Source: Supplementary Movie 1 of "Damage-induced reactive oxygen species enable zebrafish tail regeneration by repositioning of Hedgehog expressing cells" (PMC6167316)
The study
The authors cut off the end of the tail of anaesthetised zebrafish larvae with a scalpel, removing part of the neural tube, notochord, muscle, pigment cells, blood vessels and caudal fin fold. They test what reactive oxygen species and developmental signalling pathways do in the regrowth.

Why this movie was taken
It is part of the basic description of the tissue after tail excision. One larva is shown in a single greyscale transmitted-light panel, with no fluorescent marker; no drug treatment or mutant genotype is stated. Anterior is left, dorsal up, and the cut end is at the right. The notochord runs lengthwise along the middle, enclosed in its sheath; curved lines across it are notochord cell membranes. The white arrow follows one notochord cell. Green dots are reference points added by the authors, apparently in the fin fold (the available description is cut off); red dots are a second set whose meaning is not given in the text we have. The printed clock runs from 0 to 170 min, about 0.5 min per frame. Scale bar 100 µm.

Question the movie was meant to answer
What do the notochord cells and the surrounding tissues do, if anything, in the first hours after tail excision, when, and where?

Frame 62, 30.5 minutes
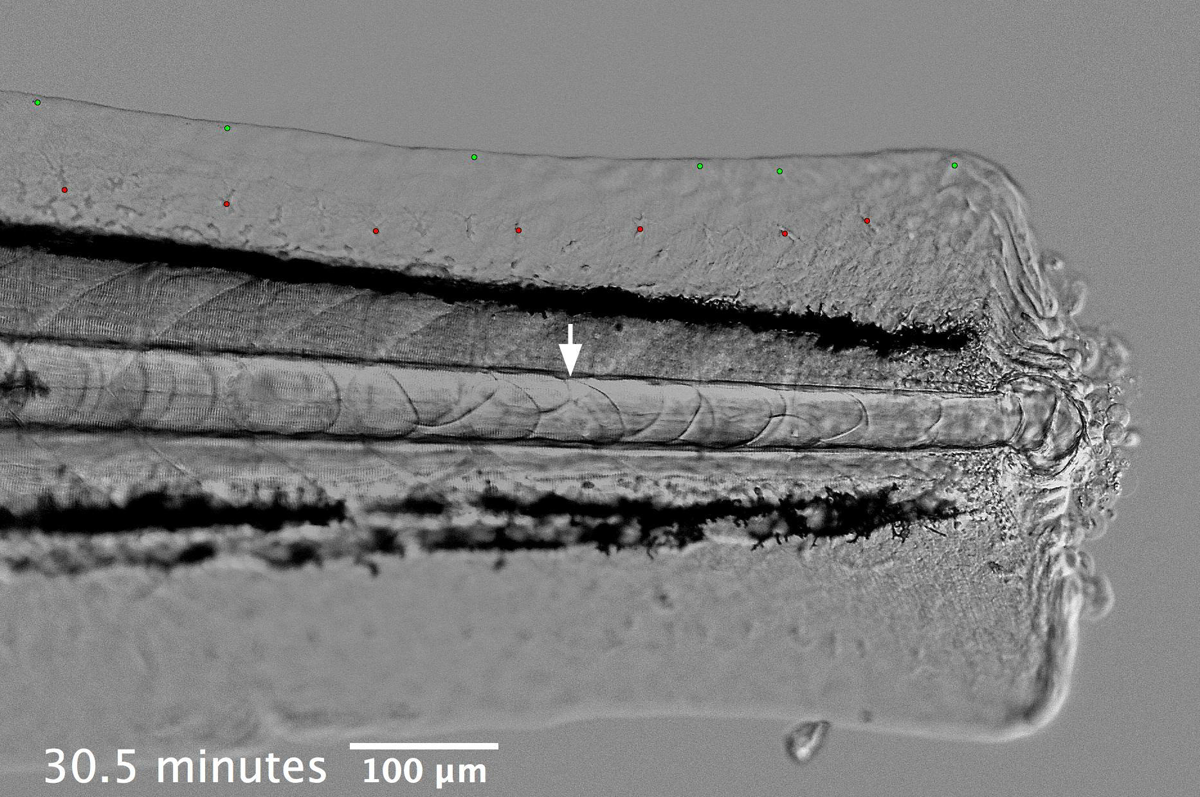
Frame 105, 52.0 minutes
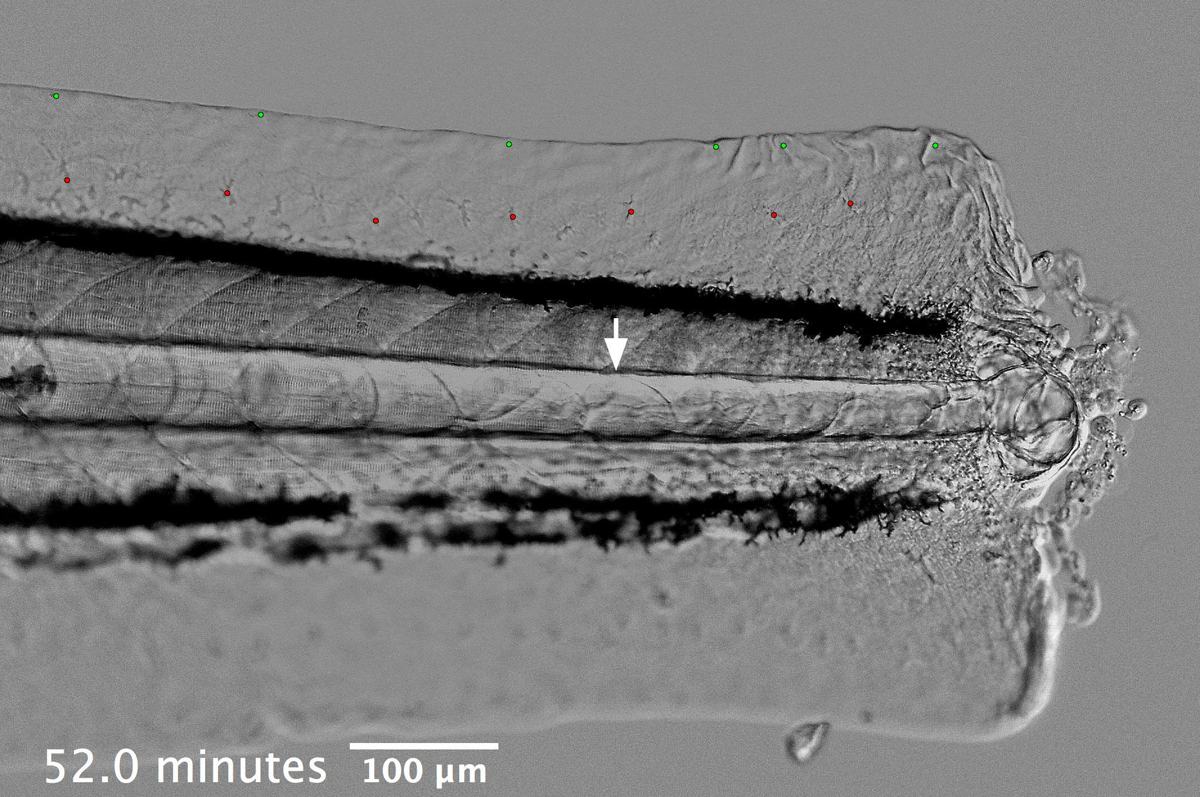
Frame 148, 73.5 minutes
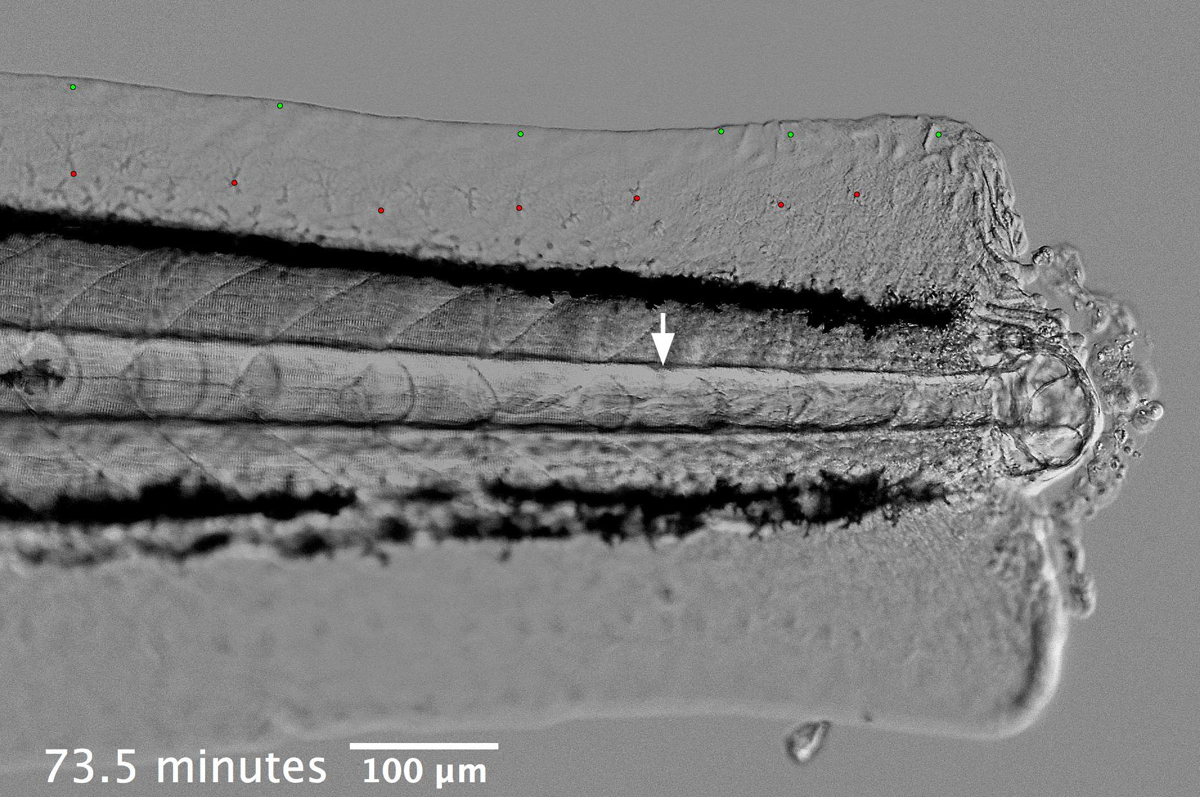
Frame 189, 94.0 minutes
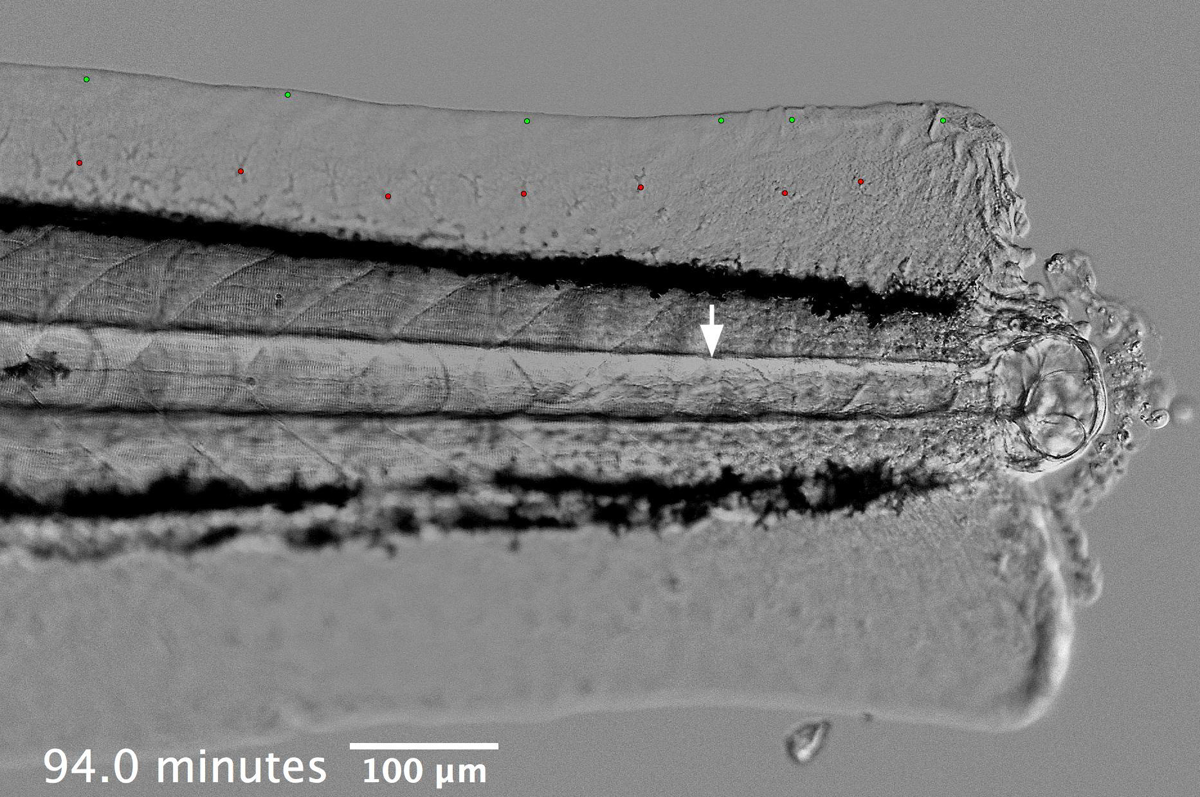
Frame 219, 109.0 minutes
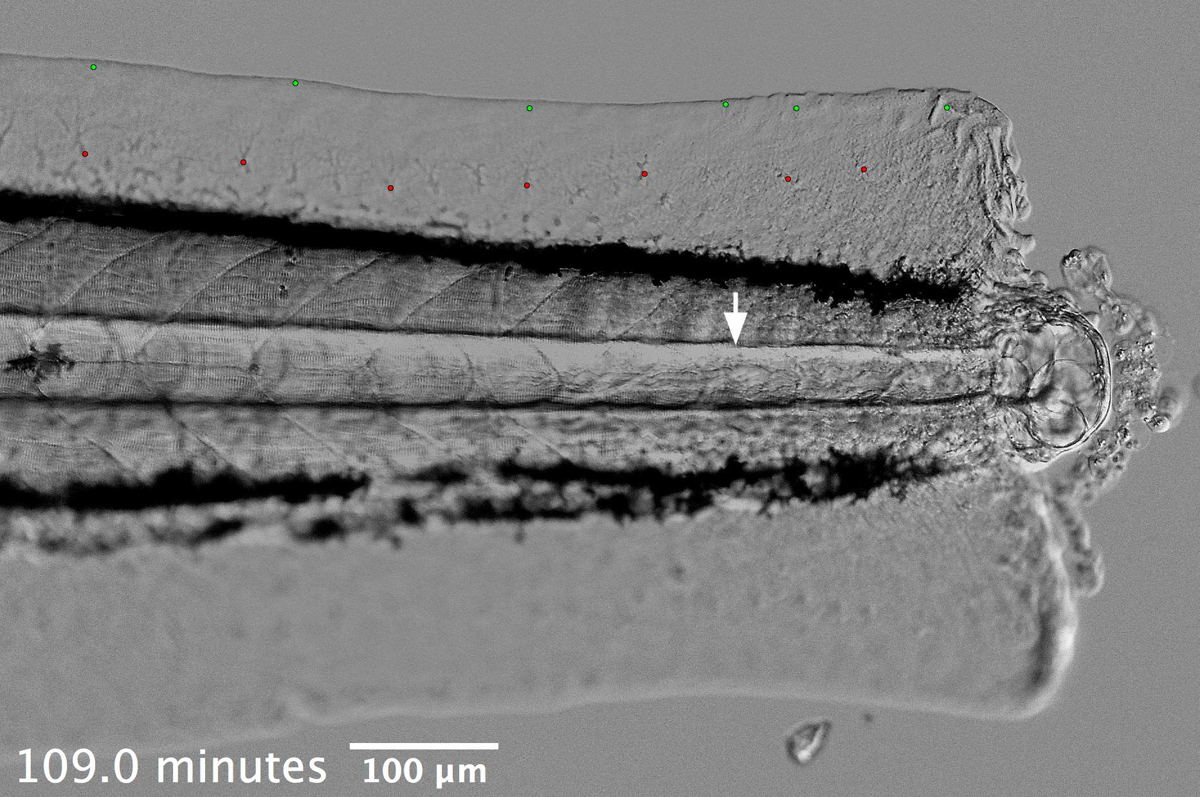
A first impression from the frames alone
The column lengthens inside a rod that does not obviously narrow, so volume must come from somewhere. Seen: cells near the stump move at about 1.4-2.5 µm/min while those about 600 µm forward move at 0.6-1 µm/min throughout, so the column stretches by a substantial fraction of the visible length. By eye, on the contact sheets, the rod does not become clearly thinner. Established: at constant volume, stretching a cylinder should thin it. Inference: cells may take up water, fluid may enter between cells and sheath, the rod may flatten in depth, or the tracked membranes may be tilting, not separating. Osmotic swelling would make the cells an active source of pressure for hours, which neither stored turgor nor external squeezing provides alone. I did not measure the diameter, and the expected thinning could be only a few micrometres.

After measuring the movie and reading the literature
Stretching notochord needs little or no added volume
In one zebrafish larva filmed after its tail was cut, the cells of the rod in the tail stretched as they slid towards the wound mainly because the rod tapers, with at most a few per cent of volume added in the part filmed.

Limits first: this is one larva in one two-dimensional movie. Depth, osmolarity and ion transport cannot be tested here, and the supplementary figures on membrane bowing and trunk length were not provided.

When the tail is cut, vacuolated notochord cells slide along their sheath and pile up outside as a bead. The first reader saw the column stretch inside a rod that does not look thinner, and suspected water uptake.

The seen part holds. Speed rises towards the stump at 7 of 7 times, and 8 of 8 distances between tracked membranes grow 1.17-1.37 times. Sheath width at a fixed place barely changes after 30 min. The authors' arrowed cell is recovered at 1.47 µm/min against 1.5.

The conclusion does not follow, because the sheath tapers from about 58 to 40 µm, halving its area. Cells narrow by travelling: the arrowed cell goes from a 46.5 to a 38.6 µm bore. With the change in window volume included, the balance closes near zero at 30-50 min. From 60 to 160 min it leaves a source of about 2%, where swelling in an unchanging bore would need 17-37%.

The fit is not perfect. The exponent relating speed to area averages -1.05, but its interval includes the constant-volume value of -1 at only 3 of 7 times. Relative to the moving trunk it is steeper than -1 at all 7, as expected if the sheath shortens, but also the direction that some swelling would give. Volumes between membranes rise 1-9% in four front pairs and fall 8-10% in three rear pairs. Swelling or fluid of a few per cent therefore stays possible; as the main cause of the stretch it is unlikely, unless the rod flattens unevenly in depth.

Where the volume comes from is more interesting. Relative to the trunk, what enters at the front edge is 76-93% of what leaves at the rear at 5 of 5 late times, and about 65% at 2 of 2 early ones (the 30 min value is weak). In this larva most of the late supply thus comes from further forward, with a smaller local share from shortening or slight swelling. What drives it is untested.

The paper attributes the flow to trunk shortening and, in review, raises osmotic pressure. Forward cell expansion pushing notochord cells backwards is known in uninjured embryos (PMC8327291). What remains new is the measured balance in one larva. Imaging the whole notochord in depth, in media of different osmolarity, would decide.

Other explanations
1. Cell swelling within the field as the main cause of stretch. Needs 17-37% added volume if the bore stayed constant; about 2% is found. 0.04. A minor contribution of a few per cent is NOT excluded (about 0.4).
2. Fluid between cells and sheath. Would enlarge the bore; the window does gain 2% from 60 to 160 min, so a thin film is possible, a main role is not (0.03).
3. Uneven flattening in depth that mimics the taper. Untested, no depth data. 0.07.
4. Membrane tilt. Speeds pooled from five dorsoventral bands agree on one smooth gradient at 7 of 7 times; late membranes are blurred. 0.03.
5. Muscle texture read as notochord. Muscle moves at -0.2 to 0.26 µm/min after 70 min, far slower than cells. Excluded.
6. Local trunk shortening supplies the flow. Partly true: relative to the trunk, entry at the front is only 0.65 and 0.64 of exit at 30 and 50 min, and 0.88, 0.92, 0.76, 0.77, 0.93 at 70-150 min. So local shrinkage plus any swelling gives about 35% early and 7-24% later. As the main late source: 0.1.

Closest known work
Nearest: PMC6167316 (source, opened). Same: posterior cell flow, bead, shortening, pressure model, and osmotic pressure as an alternative in review. Left as new: the speed gradient, its match to the taper, the volume balance and the share entering from the front, all in one larva.
PMC8327291 (opened). Uninjured embryos: anterior vacuolated-cell expansion pushes notochord cells posteriorly relative to somites; ablation reverses it. Same direction and possible anterior drive; differs in age, intact tail and no flux measurement.
PMC6309551 (opened, passages). Larval notochord amputation method and wt1b response; no mechanics.
PMC4074850 (opened, passages). Xenopus: notochord cell mass at the cut end by day 2; no mechanics.
PMC5811212, PMC7012607: abstracts seen in search only. Seven searches, open subset, found no volume balance for the cut notochord.

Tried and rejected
First flux test ignored the change in window volume and the trunk's own drift; both were added in a check. This raised the late source from -0.1% to about +2% and lowered the front-supplied share from nearly all to 76-93%.
Muscle patch tracking behind x=450 locked onto the white arrow and was discarded. A ventral strip gave 8.3% shortening against the authors' 9-10%, but single tracks are noisy (minimum correlation 0.05). In a check the arrow was masked; trunk speeds fit a line well from 50 min (residual 0.01-0.05 µm/min) but poorly at 30 min (0.24, one false lock), so the 30 min trunk-relative values are weak.
Wrong velocity locks at x=880-940 (30 min) and x=760 (90 min) were left out. Edges fail beyond x=920; times before 15 min were not used. Bootstrap windows overlap, so intervals are too narrow. Ridge tracks used the speed field as a guide, so they are not independent.
Bead size by eye seemed to follow the flux to about 110 min but not after; depth is unseen, so inconclusive.

